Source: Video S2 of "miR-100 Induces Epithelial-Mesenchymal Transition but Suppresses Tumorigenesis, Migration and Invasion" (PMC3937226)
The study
The authors study miR-100, a microRNA, in human mammary epithelial and breast cancer cells, and test what it does to cell state, tumour growth and cell movement. HMLE are experimentally immortalized, non-transformed human mammary epithelial cells; HMLE-Erbb2 cells also carry an activated rat form of the Erbb2 oncogene.

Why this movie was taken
It is one of three time-lapse movies used to follow individual cells. This one shows HMLE-Erbb2 cells transduced with miR-100; the companion movies show HMLE-Erbb2 cells without added miR-100 (Video S1) and with both miR-100 and HOXA1 (Video S3). Cells were seeded at low density on top of a collagen layer in serum-free, growth factor-free medium, left overnight, then observed for 24 hours on a Zeiss Axio Observer Z1. Single panel, greyscale transmitted light (it looks like phase contrast; the paper does not say for the movies), no fluorescent marker. No clock or scale bar is printed; the frame interval is not stated.

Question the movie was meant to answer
How do individual miR-100-transduced HMLE-Erbb2 cells behave and move on collagen over the observation period?

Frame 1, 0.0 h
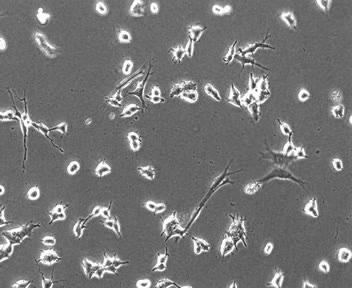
These are human mammary epithelial cells driven by activated Erbb2, carrying added miR-100 and left nearly alone on collagen. Such cells normally sit in sheets, held to neighbours by cadherin junctions and to matrix by integrins. To crawl singly, a cell must push out an actin-based protrusion, anchor it to collagen, pull with actomyosin and release its rear. Without serum or growth factors, the drive to move must come largely from Erbb2 signalling, collagen contact and whatever the cells secrete. MicroRNAs lower the output of target mRNAs, so miR-100 could alter adhesion, shape or motility together or separately. The HOXA1 companion movie suggests HOXA1 is a candidate target.

After a night of attachment, the population is strikingly mixed. Many cells remain compact and rounded, their bright halos showing they are thick and poorly spread. Others bristle with short spikes, probably retraction fibres or exploratory protrusions. A few have become spindle-shaped or branched, with processes several cell bodies long, and two are broad, thin and well spread. Many cells touch in pairs, chains or small clusters, so contacts persist, although pairs could also be recent daughters. The elongated shapes look mesenchymal-like, but shape alone does not show migration; that needs displacement of cell bodies over time.

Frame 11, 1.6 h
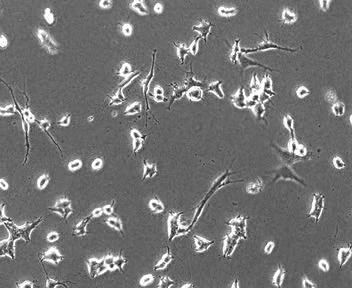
The cells are remodelling their shape far more than they are travelling: protrusions grow and withdraw while most cell bodies stay near where they began. The branched cell in the upper group has become a slender bipolar spindle, and its neighbour further along has replaced several branches with one dominant process. Such narrowing probably reflects Rac-driven actin growth winning at one or two ends while Rho-driven contraction draws in the others. The reverse also occurs: a spiky isolated cell withdrew its spikes and rounded up, and one broad cell pulled in the arm reaching a rounded, granular neighbour.

Contacts are labile too. A small cell at the end of the left-hand chain lost its visible bridge to its partner, whereas most clusters held together. The long cell with the fan-shaped end bent but barely advanced, so elongation is not yet producing net migration. Images effectively change only about every 0.8 h, hiding faster protrusion cycles.

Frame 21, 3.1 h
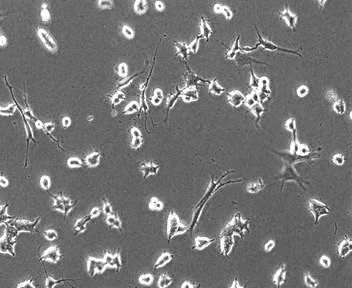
The cells are still cycling protrusions and swapping partners rather than migrating far. One isolated spiky cell drew into a compact wedge and then put out spikes all around again, without leaving its spot. Protrusion that is equal on all sides gives no net pull, so this cell probably lacks a stable front. Nearby, a rounded cell edged toward its rounded neighbour, grew short spikes and now touches it.

Contacts are being exchanged. In the arched chain at lower left, a small cell parted from its rounded partner and closed up with the cell on its other side, while a spread cell in the upper centre now reaches a neighbour through a thin process. Adhesions therefore appear weak enough to break yet still able to form.

The long upper spindle extended its leading tip as its body thinned. The fan-ended cell narrowed, and its tail pulled away from the angular neighbour, but its front did not advance: rear release without forward progress.

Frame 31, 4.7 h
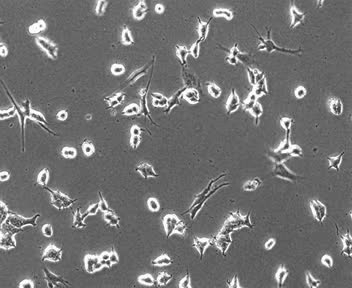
The cells are now losing contacts and pulling in long processes, and a few bodies have begun to shift. The upper spindle withdrew the tip it had extended, so that advance did not hold. Its slimmer neighbour moved its body a short way toward that tip, trailing a thin tail. In the left-hand chain, the outer cell drew up against the long spindle while its far process stayed out, as if contraction toward a firmer attachment displaced it.

Several links failed. The branched upper-right cell parted from its neighbour, the spread cell lost its thin bridge, and one cell left the nearby cluster as a wedge. New contacts still form: an angular cell reached the lobed cluster.

The fan-ended "cell" now looks like two aligned spindles, so I may have misread it as one; both ends shortened. At the right edge, a granular, probably dying body lost its separate outline against its neighbour by 3.9 h, perhaps engulfed, perhaps only stuck to it. A rounded cell at lower left separated from its neighbour; its earlier dumbbell outline now shows two clear lobes, possibly dividing, though no mitotic figure is visible.

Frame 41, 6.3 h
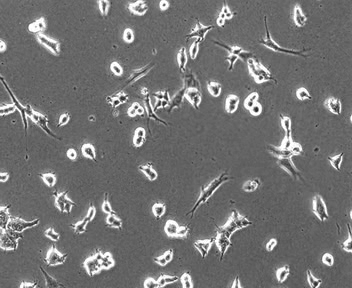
The cells are breaking larger groups into smaller ones and consolidating processes, with little sustained travel. The arched chain at lower left split at its apex into two separate pairs, and the spiky cell above it lost its thin link to a rounded neighbour, which then grew short spikes of its own. The upper-right column also parted, leaving a compact elongated cluster and a rounded pair. Contraction probably overcame weak junctions at narrow points, while other contacts held.

Some cells are becoming more polarised. The branched upper-right cell has resolved its spikes into two main processes and lengthened one slightly. The upper spindle withdrew its long upper process and pushed its lower end outward, so its polarity may be shifting. The left-hand spindle shortened its lower arm to a thin remnant, probably a retraction fibre.

The two aligned spindles closed up until they look like one. The suspected dividing cell is now a single, smaller round outline. That argues against two daughters lying side by side, but a doublet tipped on end would look the same, so division stays open. Two other rounded cells have become three-lobed, perhaps through blebbing.

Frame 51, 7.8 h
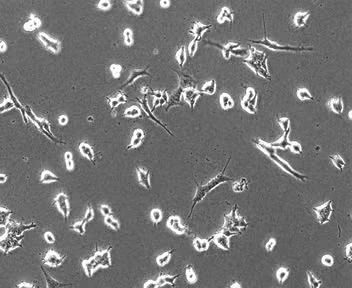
The cells are redirecting their polarity more than moving away: old processes thin while new ones grow along different axes. The upper-right spindle sent out a process toward the neighbouring cluster and flattened along that line, leaving its former upward arm as a fine thread, probably a retraction fibre. The branched cell in the central group resolved its two lower processes into a single long one. In the right-hand column, the broad, thin cell material drew into long, thick parallel spindles by 7.1 h, consistent with actomyosin contraction between firmly anchored ends.

Contacts still form as others break. A rounded cell joined the spread central cell through a thin bridge only in the last step, and the aligned spindles' end reached the granular cell.

Rounded cells are changing too. Several became two-lobed; one passed through two lobes to three, favouring blebbing or uneven contraction over simple division there, though division remains possible elsewhere. The rounded trio showed four lobes, then became angular, suggesting renewed adhesion to collagen. Sustained travel is still scarce.

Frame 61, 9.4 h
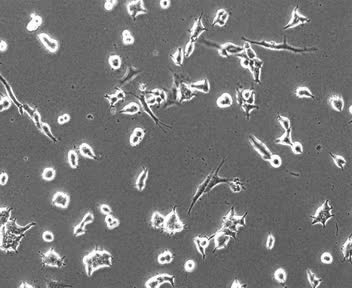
The cells are switching between anchored, stretched forms and rounded ones, and contraction is again dismantling long shapes. The parallel spindles in the right-hand column parted from the branched cluster by 8.6 h and became beaded. By 9.4 h they had shortened and a round cell sat at their lower end, with a short thread beyond it, probably a retraction fibre left on the collagen. Failing adhesions under actomyosin tension would explain this, although the rounding could also precede mitosis.

Other cells are gaining adhesion: the rounded trio flattened and grew spikes, and a rounded cell low in the centre spread against its neighbour.

The upper-right spindle lost most of its upward thread while its two ends extended, supporting the reoriented axis. The central spindle's single lower process forked and shortened, so its polarity did not hold. The "fan-ended" cell now separates into a slender spindle and a triangular cell, favouring two aligned cells. One small round cell became a doublet, possibly by division. Net travel remains small.

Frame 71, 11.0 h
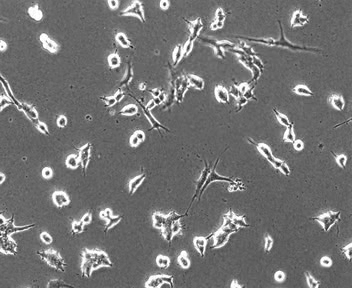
The cells are breaking symmetry again: long cells add fronts, and several rounded ones re-adhere. By 10.2 h the upper-right spindle had raised a side arm, longer by 11.0 h. Its two ends stayed out, and the inner one reached further back as a thinning process, so the reoriented axis persists but now has a competitor. Three anchored arms would pull against each other, which may be why its body barely travels. The cluster beneath it stretched into a flatter, arched strand toward the former trio, which now meets its rounded neighbour.

In the right-hand column, the round end cell extended a pointed process by 10.2 h, then became angular, which favours temporary loss of adhesion over mitosis. A small doublet near the left chain became one oval body, so lobes are again weak evidence of division.

The two aligned spindles are now clearly separate cells, one touching the cluster below. Their granular partner looks fragmented, possibly by apoptosis, though blebbing could look similar. The forked central cell first shortened, then fanned its tip and nudged forward, a small advance not yet sustained migration.

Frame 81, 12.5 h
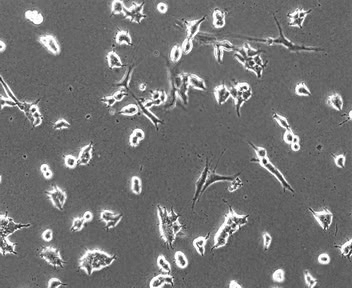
The cells are swinging further toward adhesion, while contraction still breaks the weaker links. In the right-hand column, the once-rounded end cell forked by 11.8 h, then by 12.5 h had drawn out into a long tapered process. It probably tried two fronts before one won and anchored to the collagen, which further supports temporary detachment over mitosis. Several compact cells elsewhere also grew spikes or flattened, and the cluster below the aligned spindles spread into a ragged-edged sheet.

That cluster lost its spindle partner by 11.8 h as the spindle's tail retracted. The arched strand pulled away from the former trio and bunched up, so junctions within it outlasted its bridge.

The opposite switch continues: one central spindle rounded up. The forked central cell narrowed and drew back its fanned tip, so its advance did not hold. The granular cell briefly put out a process, then compacted; death remains possible. Two round cells became doublets by 12.5 h, perhaps dividing, perhaps blebbing.

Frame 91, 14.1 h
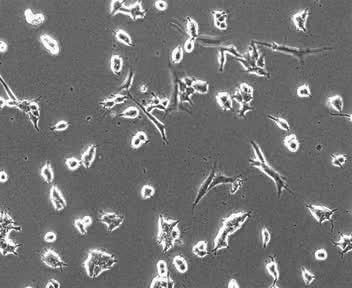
The cells are now resolving competing fronts, and one spindle finally couples this to travel. By 13.3 h the upper-right spindle had pushed its outer tip out by nearly a cell diameter, and the thick part of its body had shifted with it while the other arms still held. By 14.1 h its upward arm was gone and its inner arm much shorter, leaving a mainly bipolar cell with one short side stub. Front traction therefore probably moved the body first, and rear release then ended the tug-of-war; the gain is about one cell diameter. The central spindle also lengthened its lower tip while keeping its long tail, so it is stretching more than crawling.

Other fronts failed: in the right-hand column the tapered end split into several points, even as its rounded partner re-elongated. The triangular cell beside the granular one lost its upper process.

The clump below the upper-right spindle loosened into a strand joined to its neighbours, whereas a thin spindle lower down parted from its rounded partners. Several spiky cells became smooth ovals.

One recent doublet, on the left, became a single pointed cell by 13.3 h, so blebbing or uneven contraction explains it better than division.

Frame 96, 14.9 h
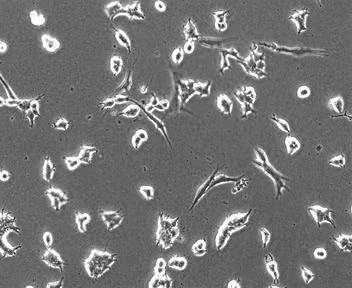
The cells are regaining grip on collagen, but that grip is not yet becoming travel. Several of the recently smooth ovals have become angular or spiky, one near the top has drawn out into a bipolar form, and the rounded lobe of the central cluster has flattened. Actin protrusion and new integrin contacts probably drive this, though at least one spiky cell did the opposite and rounded up.

The upper-right spindle did not continue its advance: it lost its short side stub and its outer end forked and drew back slightly, while the body barely moved. The central spindle pushed a tapered lower tip further out without releasing its long tail, so it is still stretching. In the right-hand column, the paired spindles shortened at both ends.

The granular cell has broken into a beaded cluster, which strengthens the case for apoptosis, while the triangular cell's arm now extends past it. Two more doublets became single pointed bodies, again weak support for division.

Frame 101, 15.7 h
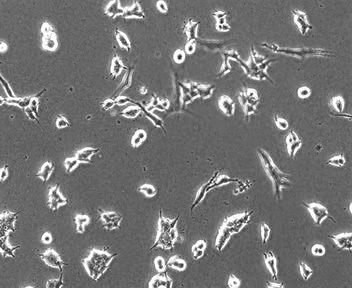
The cells are again failing to turn elongation into travel: the central spindle sharply drew back its lower tip, its leading end, while the body stayed put. Its front adhesions probably gave way under actomyosin tension before its rear did, so the earlier stretching did not become crawling.

Grip is rising elsewhere. In the right-hand column, the paired spindles merged their upper fork into one taper and flattened at the lower end. The cluster below the upper-right spindle spread and sent out long spikes. An angular cell at right traded several spikes for two opposed tails, one of them running into a fine strand that has lain beside it since the start; the strand has turned toward the cell, as if pulled. The upper-right spindle edged outward slightly.

Contacts keep turning over. At upper left, a rounded cell shifted about one diameter to meet its neighbour; without visible protrusions, passive drift or pulling is as plausible as crawling. A spindle above the right-hand column rounded up and parted from its partner. The granular cell's beads are scattering, further favouring apoptosis.

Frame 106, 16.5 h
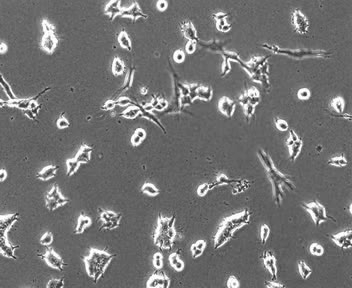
The slender spindle beside the granular cell has lost its hold on collagen and collapsed into a round cell, still joined by a thread to its triangular neighbour, which also shortened. Contraction probably outpulled its matrix adhesions while the link to the neighbour held. Mitotic rounding or early death are alternatives. The granular cell's beads remain clustered beside them, so further scattering is not supported.

Other fronts failed too: the cluster below the upper-right spindle and the large spiky cluster further down drew in their long spikes, and the bipolar cell near the top returned to spikes all round. The right-hand paired spindles splayed at both ends, again dividing their pull.

Adhesion changed more modestly elsewhere. The central spindle thinned and its blunt front became a taper reaching the same tip as before, so it regained shape but no ground. A broad, thin cell condensed into a strand meeting the arched one. At lower left, a round cell became angular as its neighbour lost a thin link below. Two rounded cells became two-lobed, weak evidence of division. Net travel remains scarce.

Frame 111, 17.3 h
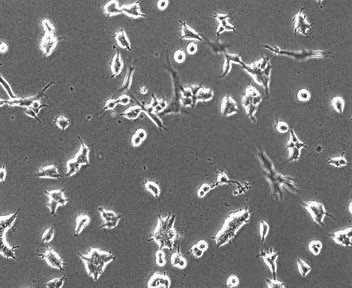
The cells are concentrating protrusion at fewer points, yet their bodies still hold position. The cluster below the upper-right spindle has drawn its ragged edge into a smoother triangle with one long tail, as if contraction now pulls against a single firm collagen anchor. The cell at the inner end of the arched strand also tightened into a wedge, parting from the round cell it had touched while keeping its thin bridge to the strand. Several compact cells grew points or spikes, including the lobed one near the top, probably through renewed adhesion.

The long cells again failed to advance. The central spindle's lower tip shortened and frayed, and the right-hand paired spindles splayed further at their lower end, spreading their traction.

The collapsed cell beside the granular remnants is now two-lobed, still tethered to its neighbour. Blebbing, early death or division could explain this. One round doublet became three-lobed and another grew a spike, which again makes lobes poor evidence of division.

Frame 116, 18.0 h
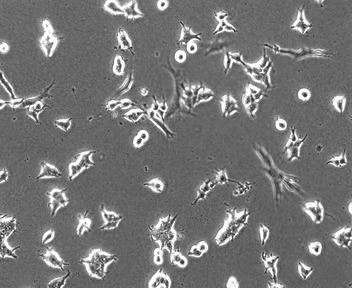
The cells are regaining grip on collagen, and the central spindle finally couples stretching to a short advance: its lower tip pushed forward while its long tail shortened, as expected when rear adhesions release before front ones. The gain is small and may not last.

The collapsed cell beside the granular remnants drew out into a beaded shape with a pointed process. This favours temporary detachment over mitosis or early death. Several compact cells also traded many spikes for fewer points: an oval near the centre became a teardrop with one process, and the lobed cluster at upper right became a three-armed star.

Elsewhere, anchors failed. The cluster below the upper-right spindle pulled in most of its long tail, so that anchor was less firm than I suggested, while an upper arm reached toward the spindle. The wedge cell lost its bridge to the strand and swung back against its round neighbour. The two-tailed angular cell compacted and let go of the fine strand it had been attached to. That strand predates the attachment, so it is more likely matrix or old debris than this cell's own retraction fibre.

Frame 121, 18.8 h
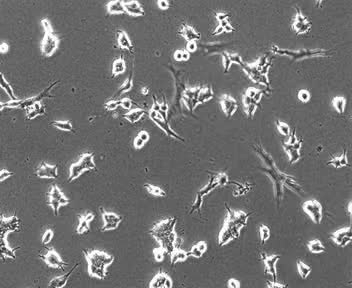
The cells are swinging toward adhesion again, and several are settling on a single axis. The cell beside the granular remnants has gone from beaded to a flat spindle with a splayed lower end, still tethered to its neighbour, which strongly supports temporary detachment over death or mitosis. The central teardrop became bipolar, a wedge near the left chain stretched out, and a cell at the lower left edge sent out a long process. Actin protrusion backed by new integrin contacts probably drives all of these.

Travel remains slight. The central spindle pushed its lower tip further out, while the upper-right spindle drew in its inner end, parting from the arm that had reached toward it, without clear body advance.

Contacts, by contrast, were gained. The large spiky cluster extended down onto the rounded doublets below it: one flattened and now bridges the cluster to a rounded pair, and another is pressed against the cluster's edge as one rounded body. The cluster below the upper-right spindle also met the tip of the rounded cluster beneath it. New cell-cell junctions are probably forming, though nothing labels them. A smooth round cell in the upper centre became two equal round halves, a better candidate for division, though blebbing remains possible.

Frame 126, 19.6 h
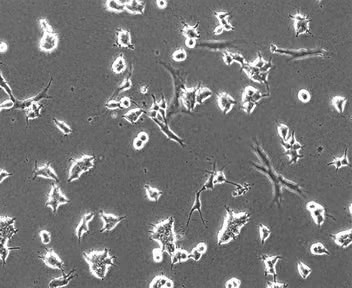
The spindle beside the granular remnants is now the most actively protruding cell: its splayed lower end has grown into a long two-pronged fork, and its body has thinned and been drawn toward the fork. Having detached earlier, it has clearly regained firm grip on collagen. Its upper end still reaches its neighbour, which has gone from rounded to spiky, so this is mostly stretching against a tether, and the two prongs may now compete.

Elsewhere, axes are again being won and lost. At lower left, a lobed cell and an angular one became bipolar, and another angular cell extended a process to the cell below it. But the central teardrop reverted to a compact, spiky form, and the lower-left edge cell pulled in its long process, so neither axis held. The wedge cell near the arched strand bunched up, and the cluster's link to its rounded neighbours thinned to a thread.

The two equal halves I favoured as a division now look like one body, which weakens that reading. Net travel remains scarce.

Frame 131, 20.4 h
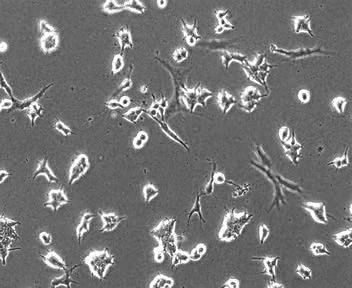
The forked spindle beside the granular remnants is now losing its stretch rather than advancing. Both prongs shortened by about half a cell diameter and its upper half thinned to a thread, while the body barely moved from the base of the fork. Contraction probably pulled the prongs' weak collagen anchors back before it could move the body, which the thread still tethers. Next to it, the spiky neighbour resolved into a smooth round cell, probably detached, and a slim spindle.

The central spindle is the better traveller. Its lower tip has pushed out again, now more than two round-cell diameters beyond its place at 17.3 h, and the thick part of its body has moved the same way over those hours. The upper-right spindle drew its outer end into a longer taper without clear body travel. The right-hand paired spindles drew in their upper ends and extended the lower one.

Adhesion rose in several compact cells: a two-lobed cell at lower right flattened into a wedge, again arguing against division, and the bunched wedge re-stretched along the arched strand. In the upper left-centre, two cells joined by a new process, whereas at lower left an angular pair parted. A nearby spiky cluster became smooth.

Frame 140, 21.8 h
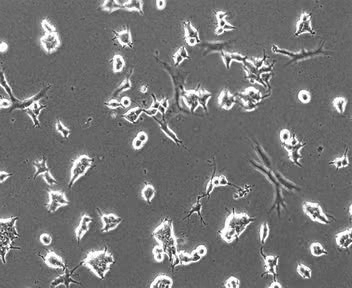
The cells are forming new contacts while long fronts lose their hold. The central spindle drew back its lower tip, leaving a fine thread that is probably a retraction fibre. Its last extension therefore carried the body no further, although the body kept the ground it had gained since 17.3 h. The upper-right spindle's outer end forked, which may divide its traction once more.

The spindle beside the granular remnants bunched up near the base of its fork as the prongs splayed and its tether became thin and kinked. Contraction probably gathered the body toward its collagen anchors, but the front gained little ground. Its smooth round neighbour became two-lobed with an angular side facing the remnants, which suits renewed adhesion, though division is possible.

Two cells below the large spiky cluster are now linked by a curved process, after the lower one lost its long sideways spike. The lower-left cluster also reached its branched neighbour, whereas a spiky upper-left cell parted from the oval cell beneath it. Net travel remains scarce.

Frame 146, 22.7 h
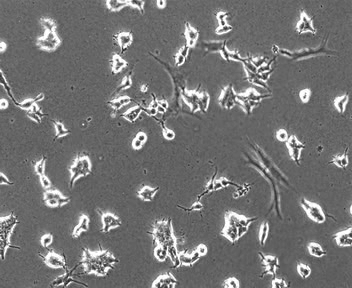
The cells are still trading grip for contraction, and the central spindle has now lost its hold on the collagen. Its body had already thickened by 22.0 h; by 22.7 h it was a round cell hanging from the cluster by a thread. Its matrix adhesions probably failed while the link to its neighbours held; mitotic rounding is possible. It did not snap back, however: the round body sits just beyond the point where its lower tip ended at 17.3 h, so an advance of at least a cell diameter was kept.

The long spindle of the left-hand chain also shortened, its free arm ending in a bulb.

Elsewhere, competing fronts resolved. The forked spindle beside the granular remnants traded its prongs for one long sideways process, and the right-hand paired spindles gathered their splayed lower end into a taper. The two-lobed neighbour flattened toward the remnants, favouring renewed adhesion over division.

Contacts kept turning over: a lower-left pair joined the cell beneath it, and two upper-centre cells met, while the slim spindle beside the large spiky cluster lost its thread to the cell below.

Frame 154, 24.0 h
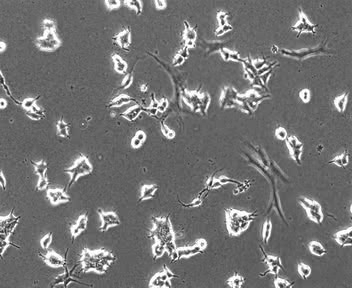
The cells end the day as they spent it, rebuilding grip and polarity without much travel. The central spindle's rounded body had become a two-lobed teardrop by 23.5 h, tapering broadly along its former thread. It is probably re-adhering or being drawn back toward the cluster, which favours temporary detachment over mitotic rounding, though two lobes leave division possible.

The spindle beside the granular remnants kept its sideways process while its body elongated and its tether thickened, so both ends still hold. A spindle in the central cluster extended a long curved process toward the broad cell's arm. Elsewhere, polarity failed: the right-hand paired spindles' lower taper forked again, and the left-hand chain lost its bulb-tipped arm.

Several smooth cells became angular or spiky, while the top-edge group split. Across the movie, labile contacts and rapid shape change outweigh lasting displacement; only the companion movies can show how much of this is due to miR-100.

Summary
These epithelial cells behave as competing anchors. Actin-based protrusions probably grip collagen through integrins, actomyosin pulls between the grips, and the body moves only when one end holds while the other lets go. At 0 h the cells range from round and poorly spread to spiky, branched and broadly spread. Until about 8 h they cycle protrusions, break small chains and redirect their axes. From 9.4 to 14.1 h some long cells round up and later re-spread, while the upper-right spindle shifts its body outward and then loses its competing arms. From 15 to 24 h many compact cells become angular or spiky, but long fronts repeatedly fork or withdraw. The central spindle inches forward between 17.3 and 20.4 h, rounds up near its front at 22.7 h and is partly tapered again by 23.5 h. Contacts stay labile but are not lost, and some last: at 18.8 h the large spiky cluster takes in rounded neighbours, which it still holds at the end, and the two clusters below the upper-right spindle meet and stay linked or in close touch. The molecular steps are inferred, since nothing is labelled.

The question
The movie answers this for its own field: cells change shape restlessly but mostly stay put. A solitary round cell beside the upper-right clusters stays within about half its own diameter for 24 h, and nearby debris drifts about as little. Two long cells are exceptions. The upper-right spindle's body moved about three round-cell diameters outward by 14.9 h, then nearly stopped; the central spindle's body ended roughly as far from its start, gaining the last part after 17.3 h. Elongation and migration look separable.

The companion movies, sampled equally often, sharpen this. Cell-covered area overlaps itself 4 h later by about 0.61 of the combined area here, but only 0.41 without added miR-100 and 0.39 with miR-100 plus HOXA1 (chance 0.12 to 0.18). Spindle-shaped cells appear in all three, so elongated shape alone is not specific to miR-100. The pattern is consistent with miR-100 reducing displacement and HOXA1 restoring it, and HOXA1 is a direct miR-99/100-family target whose loss slows migration in other epithelial cells [PMC3849180]. Yet this is one field per condition, the companions contain more out-of-focus cells, and overlap is not speed, so it cannot establish the effect.

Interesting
1. Rounding is often reversible. The spindle beside the granular remnants collapsed at 16.5 h and was flat again by 18.8 h. Adhesions may be weaker than contractility. I am fairly sure of the reversal, not its cause. Image paxillin and myosin light chain, then test mild ROCK inhibition or denser collagen.

2. Lobed doublets rarely become two lasting, separate cells. Several return to one body, and one beside the central group keeps two lobes all day without parting. Blebbing, uneven contraction or a pair turned on end may mimic or hide division, and growth factor-free medium may limit proliferation. Confidence is moderate, because divisions could fall between samples. Use H2B-GFP with EdU and faster imaging.

3. The granular cell fragments, yet its beads persist from 14.9 to 24.0 h beside cells that touch them, whereas a granular body at the right edge lost its separate outline against its neighbour by 3.9 h. This could be apoptosis with uneven clearance by neighbours. Confidence in death is moderate; in engulfment or failed clearance, low. Combine a caspase-3/7 reporter, annexin V and a pH-sensitive dye for engulfed fragments, comparing cells with and without miR-100.

